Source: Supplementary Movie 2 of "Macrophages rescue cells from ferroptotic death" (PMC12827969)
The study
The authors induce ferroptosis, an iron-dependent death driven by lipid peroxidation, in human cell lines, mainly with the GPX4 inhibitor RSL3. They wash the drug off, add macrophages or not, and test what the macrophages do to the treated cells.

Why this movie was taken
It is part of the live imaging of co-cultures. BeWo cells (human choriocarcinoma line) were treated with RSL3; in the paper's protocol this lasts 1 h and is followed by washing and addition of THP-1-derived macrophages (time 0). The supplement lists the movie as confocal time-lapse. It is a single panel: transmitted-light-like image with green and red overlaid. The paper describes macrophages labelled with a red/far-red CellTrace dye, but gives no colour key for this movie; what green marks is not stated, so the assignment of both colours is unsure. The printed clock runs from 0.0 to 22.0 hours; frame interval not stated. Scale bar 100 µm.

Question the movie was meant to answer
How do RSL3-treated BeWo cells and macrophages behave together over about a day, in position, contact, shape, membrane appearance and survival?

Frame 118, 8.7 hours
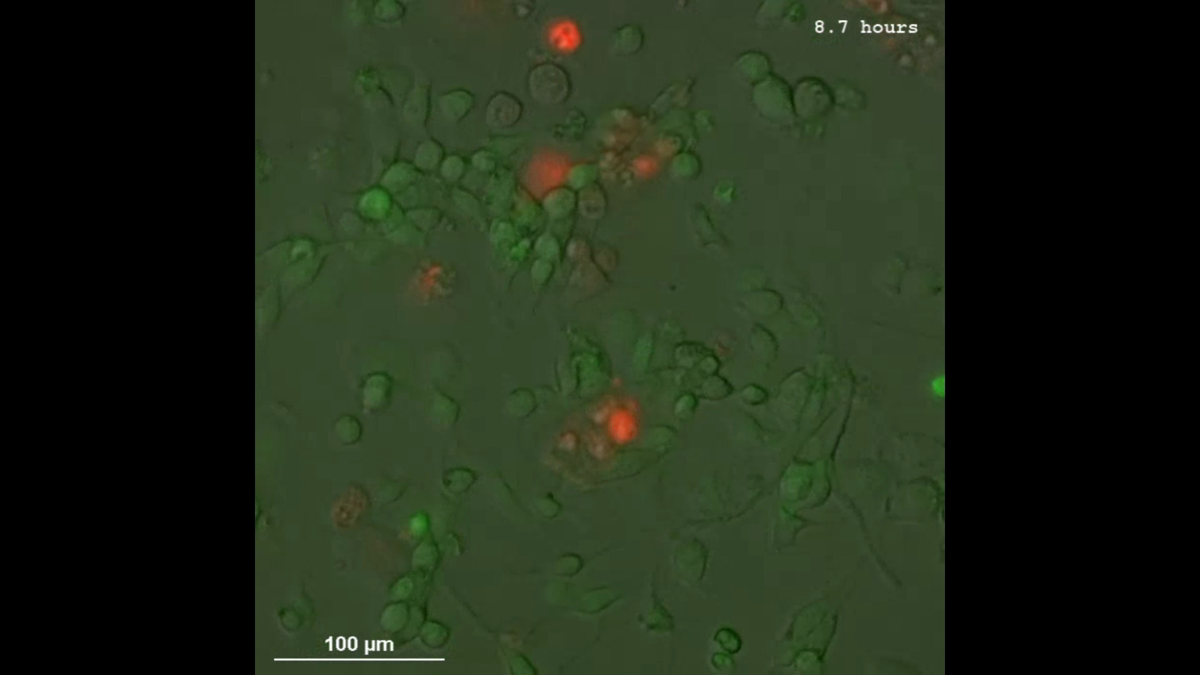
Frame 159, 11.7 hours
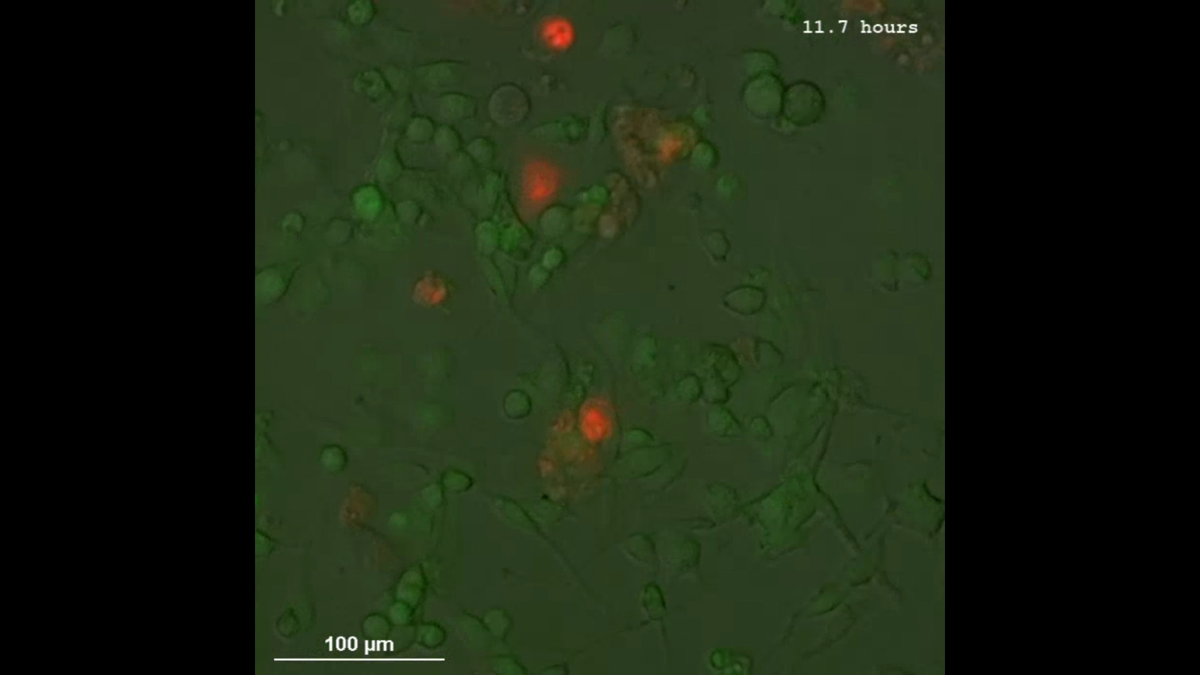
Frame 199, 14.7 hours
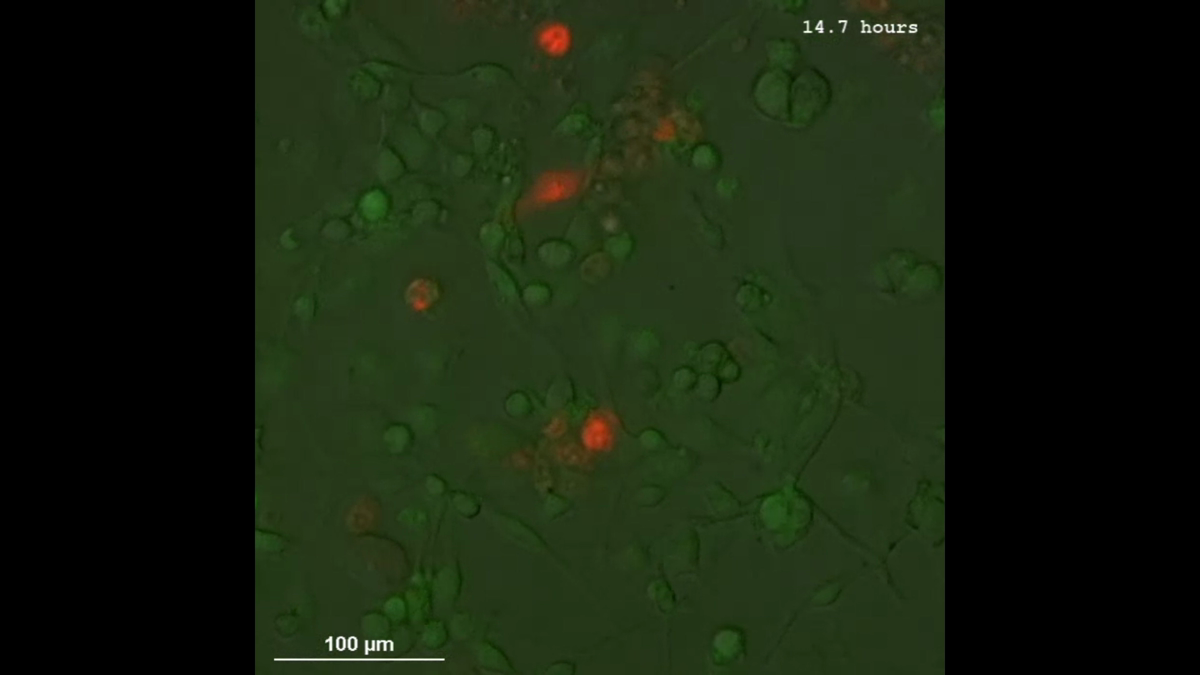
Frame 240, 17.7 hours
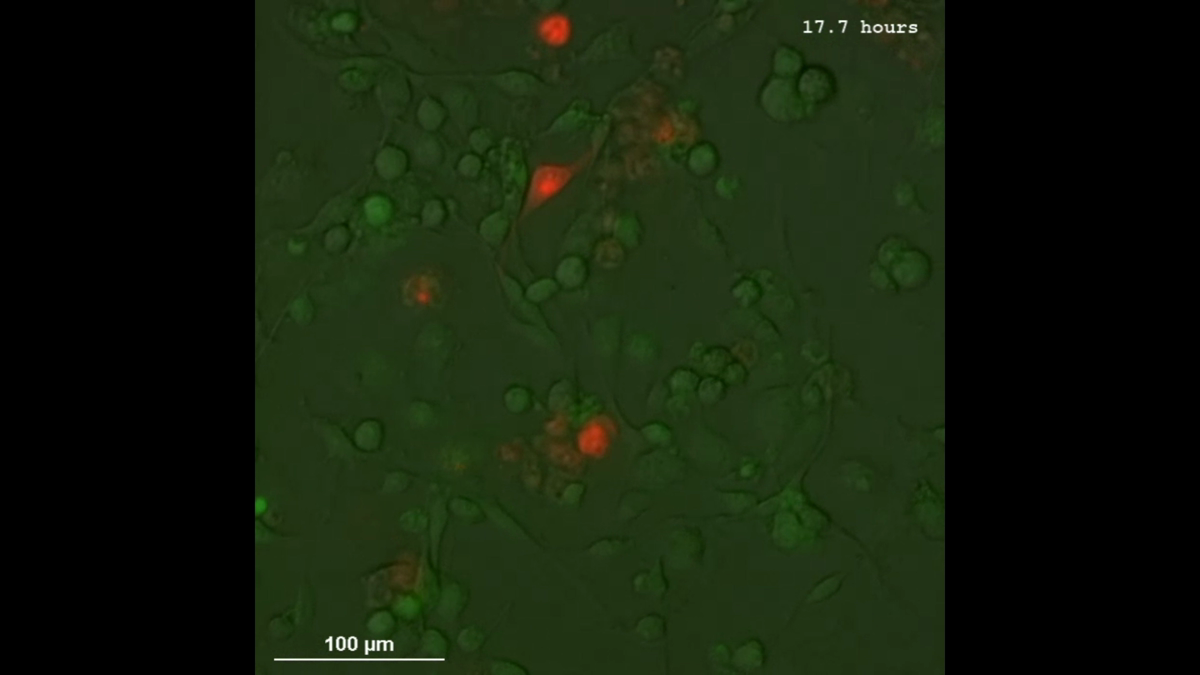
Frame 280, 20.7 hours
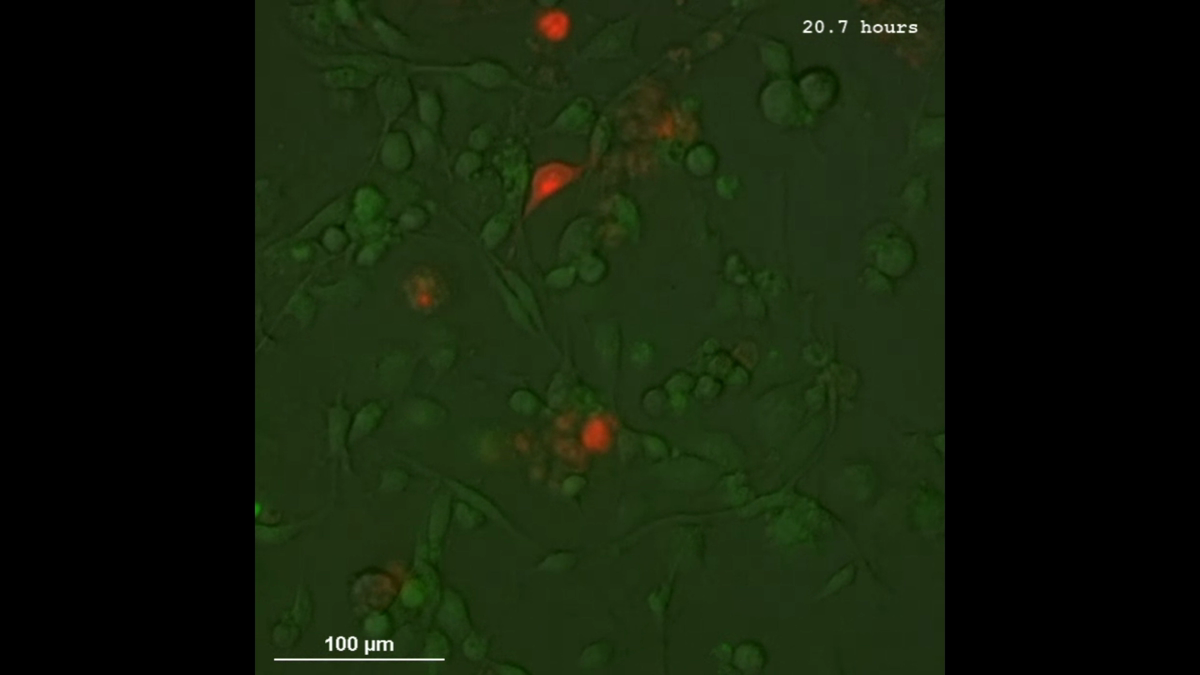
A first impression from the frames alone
A well-spread BeWo cell emerges from a blebbed, apparently dying knot. Seen: patchy bright label in the knot stretches toward the macrophages at about 7.3-8.0 h. It becomes a blurred round body, then a spindle, then a sharply outlined angular cell with a bright centre and tapering processes to 22.0 h. Known: ESCRT-III repair can delay ferroptotic rupture in other cells. Inference: the cell may have repaired its membrane or detached from damaged neighbours. It may also have been a little-injured cell hidden under others' blebs. In the last case, scoring the knot as dead at 5.7 h would undercount survivors. This is the only clear re-spreading in the field.

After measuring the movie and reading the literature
A bright cell leaves a clump of dying neighbours
One brightly labelled cell does leave a clump of blebbing, drug-treated cells and becomes a compact, tapered cell, but the clump already held a bright, smooth, elongated body at time zero, so this more likely shows a little-injured cell coming out from among damaged neighbours than a dying cell repairing itself; no death or oxidation dye was imaged to decide.

What cannot be tested comes first: the movie has no death dye, no lipid-peroxidation signal and no z-stack, so nobody can say from it whether this cell was ever injured.

RSL3-treated BeWo cells were washed and given macrophages. The first reader saw a bright cell come out of a blebbing knot and spread, and asked whether it had repaired itself. It is one cell: 1 of 4 bright red bodies followed in the field becomes angular.

The exit is real. At 7.0-8.4 h a bright body draws out into a bar and parts from a granular mass that keeps a second, dimmer spot. It is then roundish, later a spindle, and finally angular with thin processes to 22 h.

What came before changes the meaning. At 0-2.4 h the knot already holds a smooth, sharp-edged, elongated bright body on dim, blebbed neighbours. An unlimited track moves by a median 3.9 px per step, but jumps 38.8 px at frame 100, after a frame with two near-equal peaks. That it is the same cell is likely, not proven.

I first explained the patchy middle stage as loss of focus. A test went against this: blurring the early image does not give the two maxima or the edge strength seen, and a rounded neighbour has similarly soft edges. Rounding, overlap with the companion spot, or real deformation remain possible.

The end state is not broad: its outline shrinks from 526 µm² at 14.7 h to 361 µm² at 22 h. A dim red body at the knot's foot also spreads briefly and retracts.

It is probably BeWo: Movie 1, without macrophages, has red cells and no green, and this cell has almost no green. But the paper dyes macrophages red elsewhere, and one very bright red cell in Movie 7 makes the same round-to-angular change.

A macrophage role is untested. In Movie 1 the one large bright cell blebs and stays round. In Movie 5, without macrophages, one group re-extends and later balloons, so re-extension does not prove rescue.

The paper reports bulk rescue, less blebbing and, in BeWo, lower peroxidation at 4 and 24 h; I found no single-cell fate. Recovery of rounded ferroptotic cells under Fer-1 or glutathione is the nearest known result (PMC6602333). ESCRT-III delaying death is known (PMC8167089). Best reading: a little-injured cell uncovered from damaged neighbours, about 60%. Scoring the whole knot as dead would probably have missed a survivor.

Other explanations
(1) True recovery: the cell itself blebbed, then repaired, with or without macrophage help. About 10%. For: patchy label at 6-7.3 h that simple blur does not reproduce, then a polarised cell; the paper reports bulk rescue. Against: smooth before; the visible blebs belong to dimmer neighbours; no repair marker.
(2) A strongly dyed macrophage/THP-1 cell, or a macrophage loaded with red material. About 17%. For: the paper's macrophage dye is red/far-red; in Movie 7 a very bright red cell goes round to angular with tapered ends; final size only about 26 x 18 µm. Against: red occurs in Movie 1 without macrophages, and the cell lacks the green of the numerous small cells.
(3) Identity switch: the emerging cell is not the time-0 bright body. About 10%. For: two near-equal peaks at frame 96 and a 38.8 px step at frame 100. Against: median step 3.9 px and a companion peak present before and after.
(4) Global focus drift or display scaling only. Under 3%. Background darkens from 81/96/70 to 31/49/18, but the cell moves and other bright cells do not change with it.
Macrophage role: untested. In Movie 5, without macrophages, one group of cells contracts, re-extends sheets and processes (frames 60-240) and then balloons by 300-330, so re-extension alone neither needs macrophages nor proves survival.

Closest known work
Nearest opened: PMC6602333 (keyword passages): rounded glutamate- or erastin-treated HT-22 cells regain normal form after washout with Fer-1 or glutathione, followed live. Same: rounding then re-spreading. Differs: chemical rescue, no macrophages, cells followed before and after. Washout alone did not reverse it.
PMC12827969 (source, opened): macrophages rescue RSL3-treated BeWo in bulk; no single-cell fate found.
PMC8167089 (opened, keyword passages): ESCRT-III is activated in ferroptosis and delays death; not measured here.
PMC9622947 (not opened, search abstract only): review of ESCRT repair delaying regulated death.
PMC12877012 (not opened, search abstract only): photoreceptor-line cells recover from apoptotic rounding and blebbing.
Left as new: only one movie example of a presumed BeWo cell leaving a blebbing cluster beside macrophages.

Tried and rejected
Splicing or skipped frames: only 20-min steps with repeats. Global focus drift: other bright cells and field texture do not follow. Local defocus as the full cause of the patchy stage: tested by blurring frames 37 and 46, did not reproduce it, so I no longer rely on it. Distance-limited tracking as proof of continuity: replaced by an unlimited one. Peak brightness as recovery: late rise comes with contraction. Areas in a check are in wrong units (scale bar misread); redone in a check. Top-cell reference unreliable where it leaves its box. Movie 7 BeWo are unlabelled, so recovery there is not testable.

